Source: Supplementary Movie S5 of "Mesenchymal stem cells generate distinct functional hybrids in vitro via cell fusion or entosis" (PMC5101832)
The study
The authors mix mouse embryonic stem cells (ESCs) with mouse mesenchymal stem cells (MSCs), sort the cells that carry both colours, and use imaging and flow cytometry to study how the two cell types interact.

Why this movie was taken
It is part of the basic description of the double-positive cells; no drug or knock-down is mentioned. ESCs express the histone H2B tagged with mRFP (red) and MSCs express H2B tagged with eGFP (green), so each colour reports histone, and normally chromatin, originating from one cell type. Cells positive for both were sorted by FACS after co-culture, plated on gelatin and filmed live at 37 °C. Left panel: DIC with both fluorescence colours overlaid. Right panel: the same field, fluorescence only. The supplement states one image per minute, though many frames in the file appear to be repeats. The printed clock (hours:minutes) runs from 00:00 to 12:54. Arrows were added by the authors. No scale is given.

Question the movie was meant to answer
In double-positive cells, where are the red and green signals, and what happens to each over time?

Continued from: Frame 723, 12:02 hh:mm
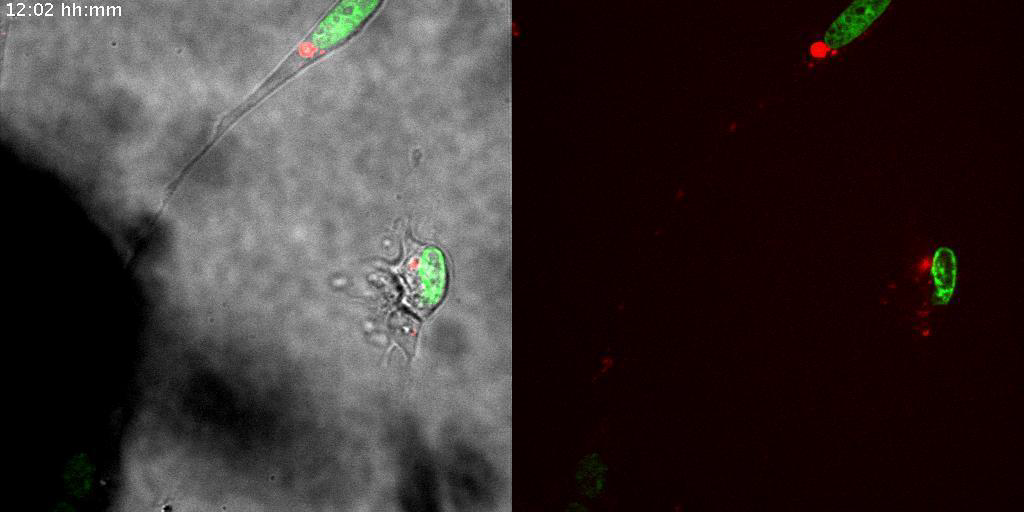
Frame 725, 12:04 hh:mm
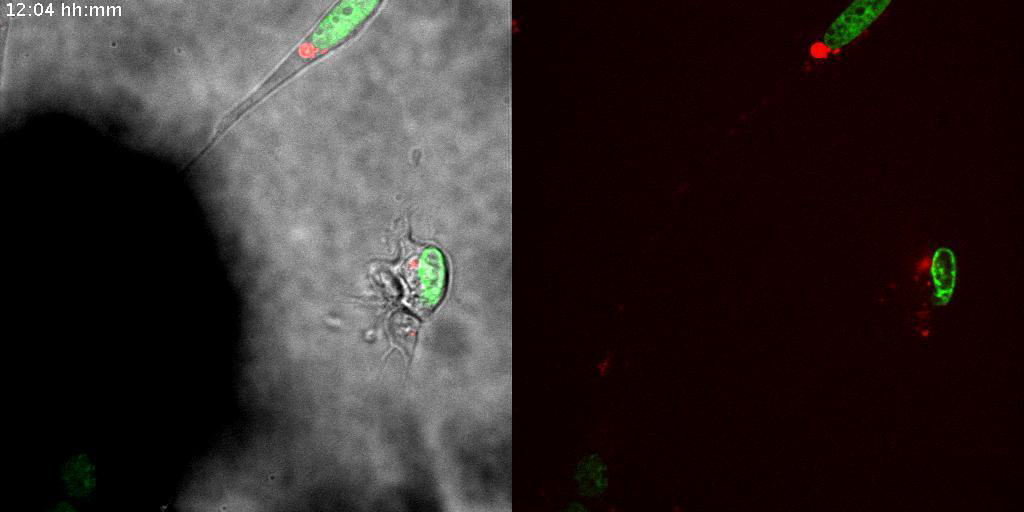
The rounded MSC is still actively blebbing, which suggests it retains enough ATP and actomyosin contractility to push membrane out and pull it back. In two minutes the small outlying blebs shift or disappear, while larger lobes stand out beside the nucleus and at one end of the cell. Thin fibres still reach outward, probably retraction fibres anchored where the cell was once spread. Its H2B-eGFP chromatin keeps its bright rim without breaking into fragments, so early apoptosis remains the likely reading but is not proven. The ESC-derived mRFP stays as an irregular patch and scattered puncta outside that rim, with no clear further loss.

The daughter's compact body and interphase nucleus are unchanged. Puncta midway along its process fade to a faint streak, from vesicle movement or focus, while a distal one persists. The process has not visibly retracted: the spreading dark out-of-focus object hides its far part in DIC.

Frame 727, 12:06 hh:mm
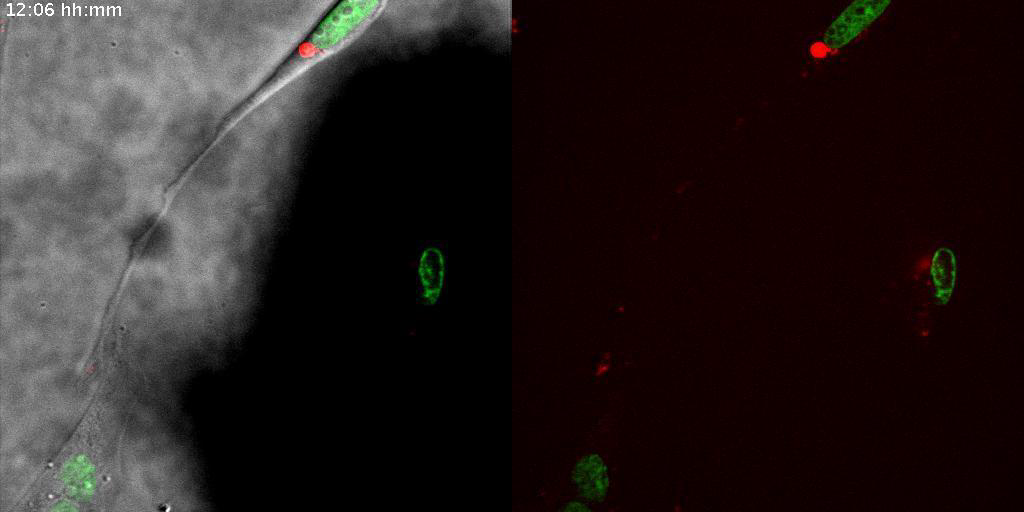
The daughter still holds its long process fully extended. As the floating object drifts off, the process proves continuous down to the eGFP-positive cell below, so the hidden stretch had not retracted. Small H2B-mRFP puncta are spaced along nearly its whole length, and the brightest distal cluster sits close to where its tip meets or overlaps that cell. This fits endosomes or lysosomes carried along microtubules. Midway puncta are visible again, so the fading I noted at 12:04 was temporary and not a loss of cargo. Closeness at the tip does not show transfer, and the lower cell's nuclei carry no evident mRFP. The daughter's compact body is unchanged.

The object now hides the rounded MSC in DIC, so its blebbing cannot be followed. Its H2B-eGFP rim stays whole, without nuclear fragmentation, and the mRFP remains a diffuse patch outside it. Both signals look slightly dimmer, but shading by the object could cause this, so it is not evidence of degradation.

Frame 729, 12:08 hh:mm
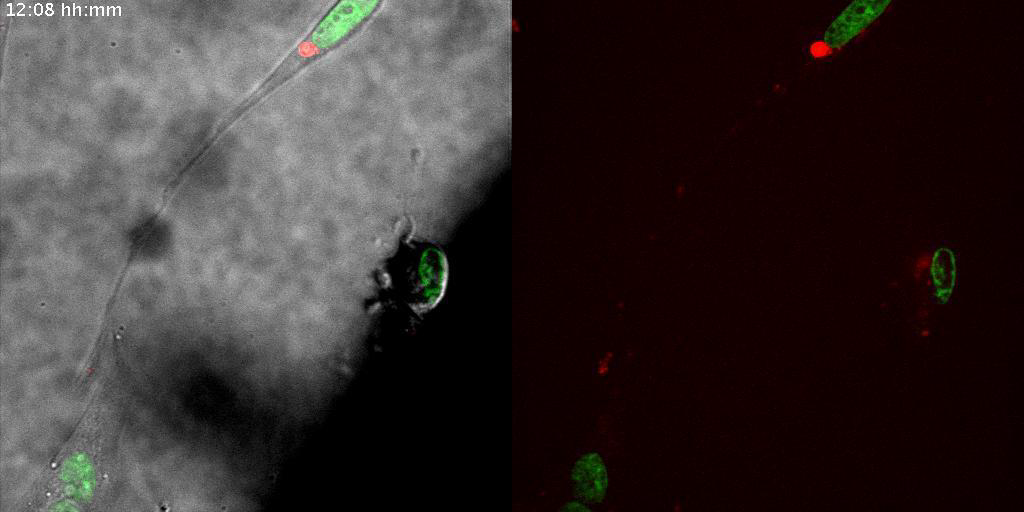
The dying MSC has neither detached nor broken up while it was hidden. As the floating object moves off, the cell is still rounded, with lobes and a curled projection on the side away from its nucleus, and a smooth edge close against the nucleus on the other. Blebs thus remain confined mostly to one side, probably where the cortex is weaker or the cytoplasm is gathered, though two minutes with one view hidden cannot show whether they are still cycling. Its H2B-eGFP rim stays continuous, so the nucleus has not fragmented. The ESC-derived mRFP remains as a diffuse patch and puncta among the lobes, outside the rim, with no clear further loss.

In the daughter, an mRFP punctum is now distinct in the process just beyond the compact body, while the midway and distal puncta hold roughly their places. This fits short-range vesicle movement or a focus change. Body and nucleus stay separate and unchanged.

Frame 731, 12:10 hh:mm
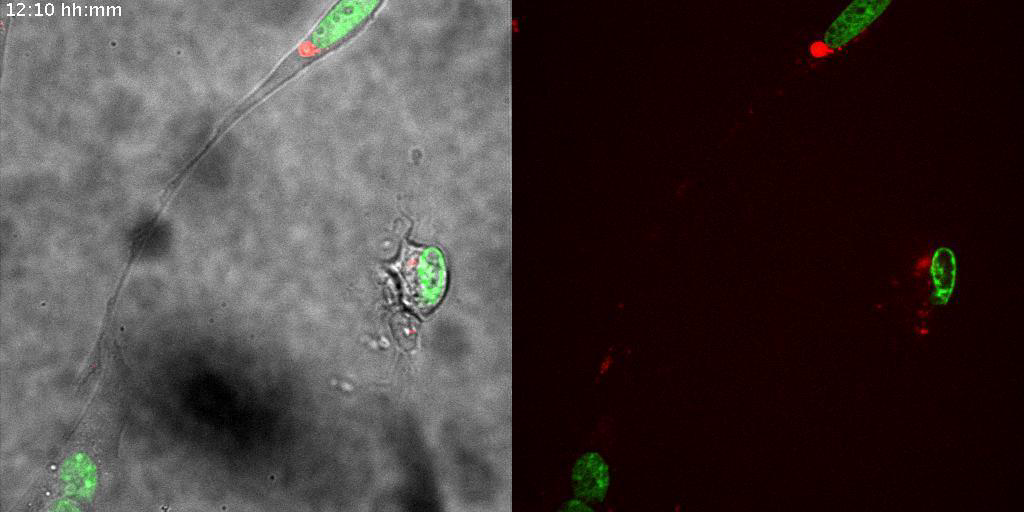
The dying MSC is still attached and its main body holds together, with its contents now clearly sorted: the nucleus is pressed against the smooth edge, and granular cytoplasm fills the opposite side. The margin there is drawn into corners, with pale lobes beyond it and thin fibres below, so remaining adhesions probably still anchor the shrunken cell. A large translucent lobe at its lower end encloses or overlies an H2B-mRFP punctum beside a refractile granule. Blebs can carry vesicles outward, but this punctum was already near there at 12:08, so no new movement is shown.

The H2B-eGFP rim is brighter again and unbroken now that the object has cleared, confirming that the dimming at 12:06 was shading rather than histone loss. The remaining ESC-derived mRFP stays outside it.

In the daughter, the punctum just beyond the compact body is gone and the midway one has faded, again from vesicle movement or focus; body and nucleus remain separate.

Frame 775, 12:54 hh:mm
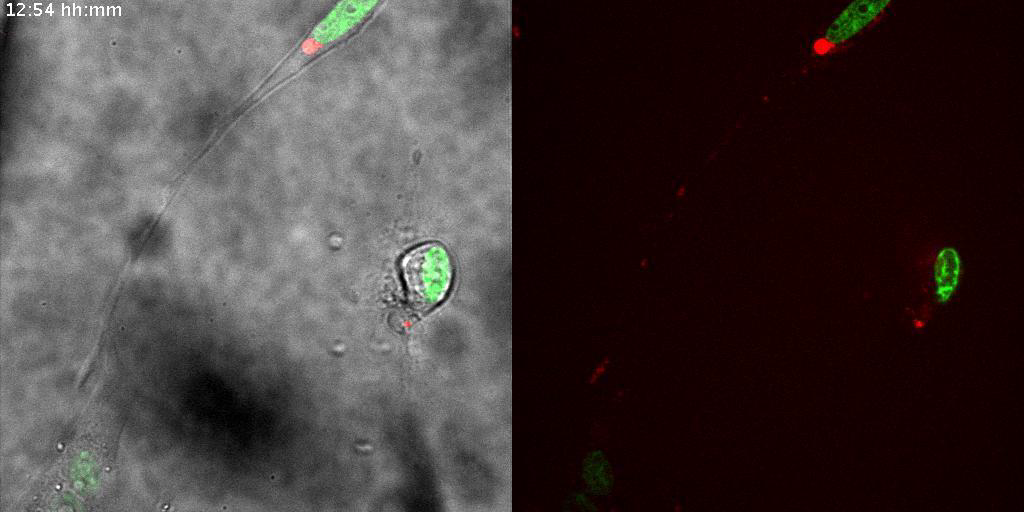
The dying MSC is settling into a more compact, quieter state: its drawn-out corners are gone by 12:24, and from then it keeps a smooth, teardrop-shaped body with small vesicles beside it. Loss of remaining adhesions and waning blebbing probably explain this. Its ESC-derived mRFP patch fades progressively from 12:16, leaving mainly one punctum in the lower lobe. Leakage or degradation could cause this, but from 12:40 a focus shift also dims the lower cell's nucleus and alters the dying cell's H2B-eGFP rim, so neither later change proves chromatin remodelling. The nucleus remains unfragmented, leaving apoptosis unconfirmed.

The daughter keeps its process extended, with puncta spaced along it and a persistent distal cluster, but no visible transfer. Its mRFP body is still compact beside interphase chromatin without evident mRFP. It is stable over this interval, yet its diameter is only about two-thirds of that in the mother cell at the start, so it has probably been slowly digested. Nearly 13 hours including one mitosis therefore favour enclosed ESC material over fused nuclei, with gradual but incomplete clearance in this surviving cell.

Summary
The MSCs carry ESC-derived H2B-mRFP as compact bodies and small puncta, separate from their own H2B-eGFP chromatin. The bodies behave like enclosed cargo undergoing slow breakdown, probably in entotic vacuoles or phagolysosomes, and the puncta like motile endosomes or lysosomes. At 00:00 one MSC is spread with a body beside its nucleus, and its neighbour is rounded. Between 01:52 and 02:38 the spread cell divides. Its body stays compact without joining the chromosomes, and one daughter inherits it whole. The neighbour spreads, and its irregular mRFP mass rounds into a sphere by about 03:40, with knobs and puncta at its edge at times. From about 04:00 to 10:48 the sphere's diameter falls by roughly a quarter, or about 60% in volume if spherical. The daughter's body loses about a third of its diameter over the movie. The neighbour advances until about 06:36, then slowly retracts. The daughter reverses direction by 07:08 and sends puncta down a long process. At about 10:28-10:36 the neighbour's chromatin dims and shows a rim; between 10:48 and 11:00 the cell rounds, then blebs and is probably dying. Its sphere is flattened, re-forms smaller by about 11:12, then fades. The daughter survives to 12:54 with its smaller body and puncta.

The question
The movie answers location clearly at this resolution: eGFP occupies MSC nuclei, while mRFP lies in separate bodies and puncta (00:00, 05:12, 10:36, 12:54). The division at 01:52-02:38 is the strongest evidence against shared, fused chromatin. In the study's fused cells (Movies S1, S10), both nuclei contain both labels, and at mitosis both chromatins condense onto one plate; neither happens here. An early overlap in the neighbour cleared by 03:24. On fate, eGFP stays in the nuclei, though it dims gradually. mRFP declines in the large bodies while puncta remain spread through the cells, is shared unequally at division, and fades further in the dying cell. This fits degradation of engulfed ESC material: entotic vacuoles are known to shrink and redistribute cargo by fission (PMC7822940). The movie shows neither uptake, an enclosing membrane nor a bud clearly detaching; bleaching could exaggerate the decline, and weak mRFP in the nuclei cannot be excluded.

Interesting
1. One daughter inherits the whole large body while both receive puncta. Division could therefore produce MSCs with little mRFP by dilution, in addition to the gradual shrinkage seen within cells. The unequal inheritance is clear for this one division; its generality is unknown. Tracking many lineages and measuring total mRFP per daughter would separate dilution from degradation.

2. The neighbour's chromatin changes about 15 minutes before its body collapses, while its sphere is still compact, and the sphere re-forms after the collapse. This order argues against sudden rupture of the sphere as the trigger of death, but a local focus change could mimic the nuclear change and a slow leak would be invisible. Confidence in any causal link is low. Z-stacks with LAMP1, galectin-3 (a lysosome-damage reporter), annexin V and a caspase-3 reporter would show the order, with single-positive MSCs as controls.

3. Knobs and puncta gather at the sphere's edge (03:40-04:38, 06:14-07:08) while it shrinks, and puncta travel far along the daughter's process, clustering where its tip meets or overlaps another cell (12:06, 12:54). The sphere may feed the puncta by fission; whether any cargo passes to the other cell was not seen. Faster imaging with LAMP1, plus mTORC1 or PIKfyve inhibition, would test vacuole fission; a labelled recipient membrane would test transfer and nocodazole the transport.

